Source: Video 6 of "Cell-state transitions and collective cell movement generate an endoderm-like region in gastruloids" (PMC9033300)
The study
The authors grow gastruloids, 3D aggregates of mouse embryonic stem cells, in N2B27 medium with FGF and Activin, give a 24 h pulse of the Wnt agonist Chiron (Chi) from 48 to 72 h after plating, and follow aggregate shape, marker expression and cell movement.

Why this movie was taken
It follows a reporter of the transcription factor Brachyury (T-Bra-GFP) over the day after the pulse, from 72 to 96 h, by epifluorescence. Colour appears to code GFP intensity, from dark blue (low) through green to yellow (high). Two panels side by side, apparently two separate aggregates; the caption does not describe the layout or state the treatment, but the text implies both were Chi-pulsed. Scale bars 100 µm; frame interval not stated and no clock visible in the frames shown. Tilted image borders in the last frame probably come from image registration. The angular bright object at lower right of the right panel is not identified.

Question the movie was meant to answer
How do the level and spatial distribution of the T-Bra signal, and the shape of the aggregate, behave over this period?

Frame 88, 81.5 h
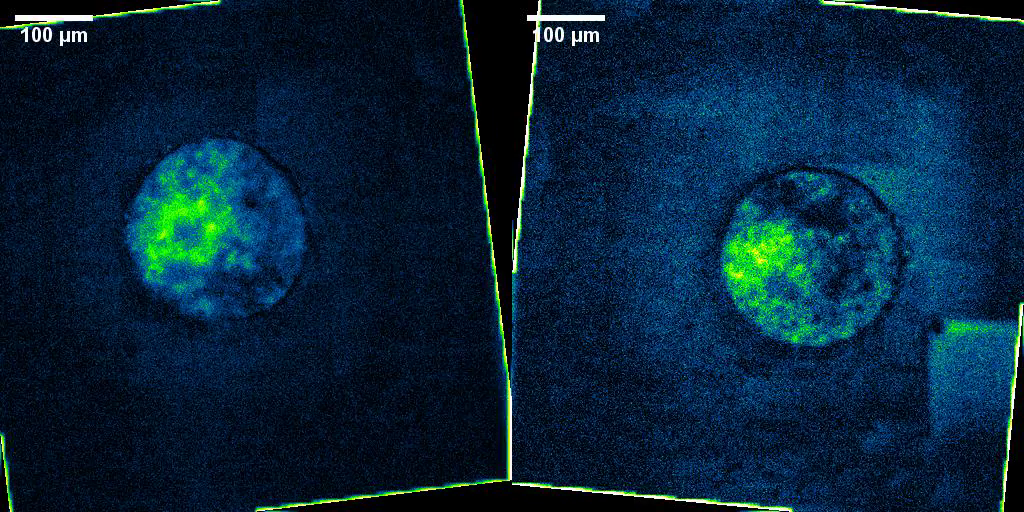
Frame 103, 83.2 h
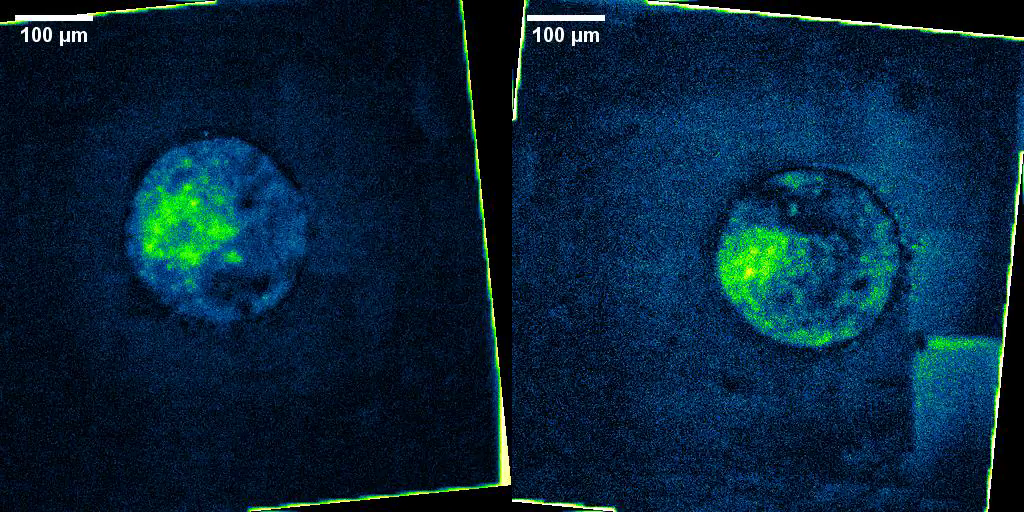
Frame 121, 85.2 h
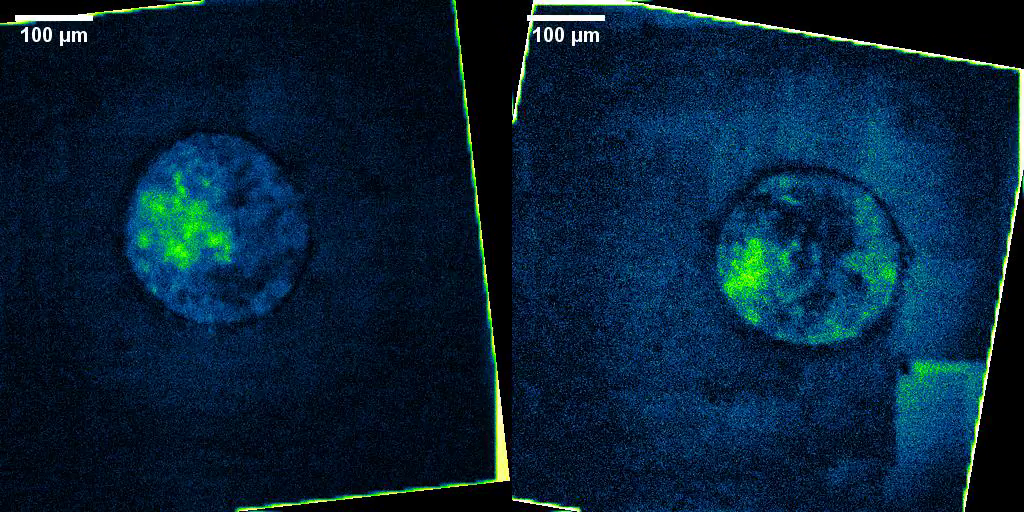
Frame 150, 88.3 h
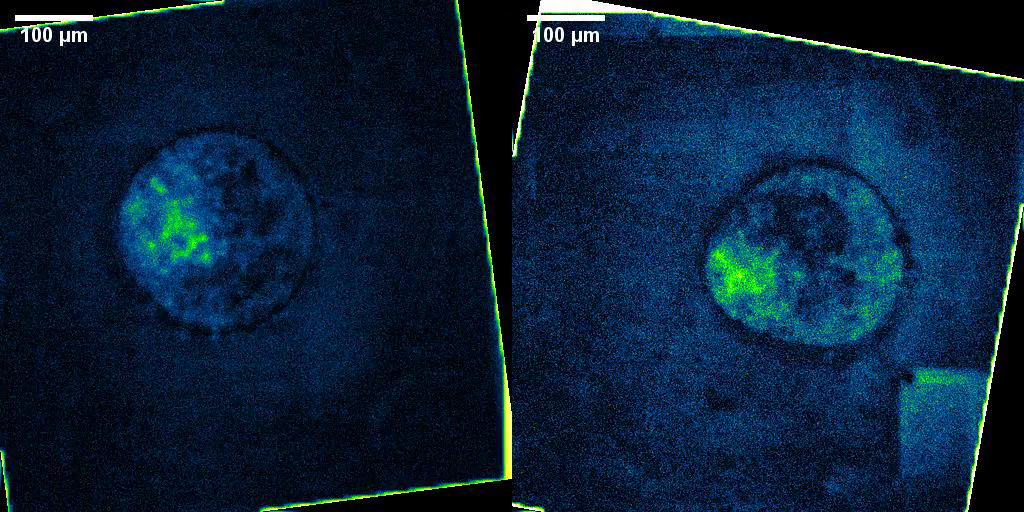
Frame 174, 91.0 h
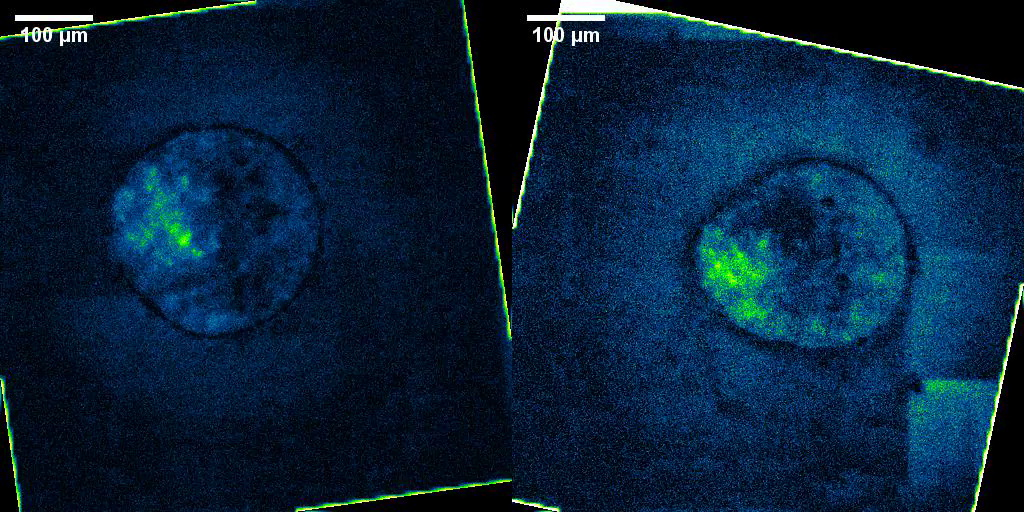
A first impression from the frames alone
A cell-sized dark spot persists for about 10 h and recedes from the far margin. A compact dark spot, roughly 15 to 20 µm across, can be followed by eye in most sheets from about 82.2 to 91.2 h and probably to 92.5 h. It does not shift with the stationary angular object as the panel is realigned, so it belongs to the aggregate rather than to the camera or well. Its distance from the far margin roughly doubles, from about 40 to 50 µm to about 85 to 95 µm, while the aggregate lengthens by only about a quarter. Uniform growth cannot explain that. Cells may be added or accumulate at the far rim, where weak T-Bra appears, or interior tissue may flow toward the T-Bra pole. The spot could be a small lumen, a dead cell or a few T-Bra-negative cells. If it is a material landmark, the deformation is uneven before and during tapering.

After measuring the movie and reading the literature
Dark spot drifts inward with known tissue flow
In one mouse stem-cell aggregate that is forming its axis, a single small dark inclusion near the far edge ends up much deeper inside over about ten hours than even growth would allow, which fits the tissue circulation the authors already describe.

As a gastruloid breaks symmetry, Brachyury gathers at one pole and the opposite end loses it. In the right-hand aggregate of Video 6 one compact dark spot lies inside that opposite end. Is it one object, and does its retreat from the far edge mean more than growth? Three tests could not be run: depth imaging to exclude a roll, landmarks in an unpulsed aggregate, and a marker for what the spot is.

It is a single object. On 184 unique frames (every sixth is a repeat) it moves at most 1.4 pixels per frame, backward tracking returns the same path, and it is the only one of 60 seeded blobs that stays strong from about 80 to 89 h; it is trackable to about 93 h. Its distance to the far edge rises from 36 to 96 µm while the aggregate lengthens 20 percent; even stretching would give about 43 µm. So deformation is uneven, on the evidence of one landmark in one of two aggregates.

Two other aggregates agree. Seeding every bright body near the far edge without selection, 6 of 6 tracks in Video 12 and 4 of 4 in Video 8 receded further than growth predicts. Some Video 12 tracks jumped or merged, so at most four are clearly distinct, and half of the tracks in each movie are strong throughout. Video 14, which starts at 90 h, does not show the retreat.

The likely cause is flow, but this is inferred. In Video 6 the core moves toward the pole faster than the rim. However, with the spot masked, nearby tissue moves more slowly than the spot in all four windows, and the medium itself appears to drift after registration, so absolute speeds are unreliable and inward flow cannot be separated from tissue added behind.

The source paper already supplies the explanation: core flow toward the tip with return flow at the periphery, absent without the Wnt pulse. Its Figure 3A shows round bodies near the rim at 80 h and deeper at 92 h, and its Methods call bright bodies dead cells and mask them before measuring flow. In what I read it does not use inclusions as landmarks or mention the spot; only that readout is left as new.

The spot is darker than the medium, which fits a fluid pocket or refractile dead cell as well as cells lacking Brachyury. Dead bodies in the two-photon movies are often bright in green, so the match is by behaviour only. The observation is sound, its reading as uneven deformation is supported, and the finding is largely ordinary.

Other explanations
1) Whole-aggregate roll (about 0.1). For: one plane only, registered movie. Against: T-Bra pole stays at its edge, spot keeps width and contrast about 10 h, core/rim shear; in-plane rotation cannot change the gap. Not excluded without z. 2) Different dark spots replacing one another (<0.03). Against: max step 1.4 px, same path forward and back, unique persistence. 3) Camera, well or compression artefact (<0.02). Against: moves independently of the angular object; none of 12 outside seeds persists. 4) Uniform growth (<0.03). Against: x1.20 length vs x2.7 gap. 5) Rear growth or accumulation alone (about 0.1). The spot moves about 38 µm poleward in the panel and margin displacement supplies the rest, but that split depends on the registration frame, so flow and accumulation are not separable from one landmark. IDENTITY unresolved: fluid pocket or small lumen about 0.4 (the large SRB-filled lumen of Video 12 lies in a GFP-dark patch, core and inner ring 18-39 vs outer ring 44-66); dead or refractile cell about 0.35 (spot 17-22 vs medium about 50; but bodies that Methods would call dead cells are often GFP-bright); T-Bra-negative cells about 0.25.

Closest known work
Nearest, opened: PMC9033300 (the source). Same: core-to-tip flow and peripheral backflow after the Chi pulse. Differs: inclusions are removed rather than used as landmarks, and Video 6 is used only for T-Bra level. Left as new: only the landmark readout (inclusions near the far margin end up deeper than growth allows). PMC13752376 (opened by keyword only): collective cell streams in gastruloids on substrate; nothing on far-margin inclusions in those passages; its reference list names Gsell et al., Nat Phys 2025, 'Marangoni-like tissue flows enhance symmetry breaking of embryonic organoids', not found in search and not read. PMC5702072 (not opened, search abstract): T/Bra polarization and elongation.

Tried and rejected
Hand-picked landmarks: one Video 12 seed and one Video 8 seed had weak or switching tracks, so I replaced the selection by unselected seeding. Agreement of spot speed with local flow weakened once the spot was masked. T-Bra at SRB bodies is not consistently dark, so it does not identify the spot. No second landmark in either Video 6 aggregate. Video 14: median gap to the top 94 to 121 µm, nearest decile 63 to 44 µm over 90-105 h; rough mask, aggregate partly leaves the frame; no recession of the nearest bodies.

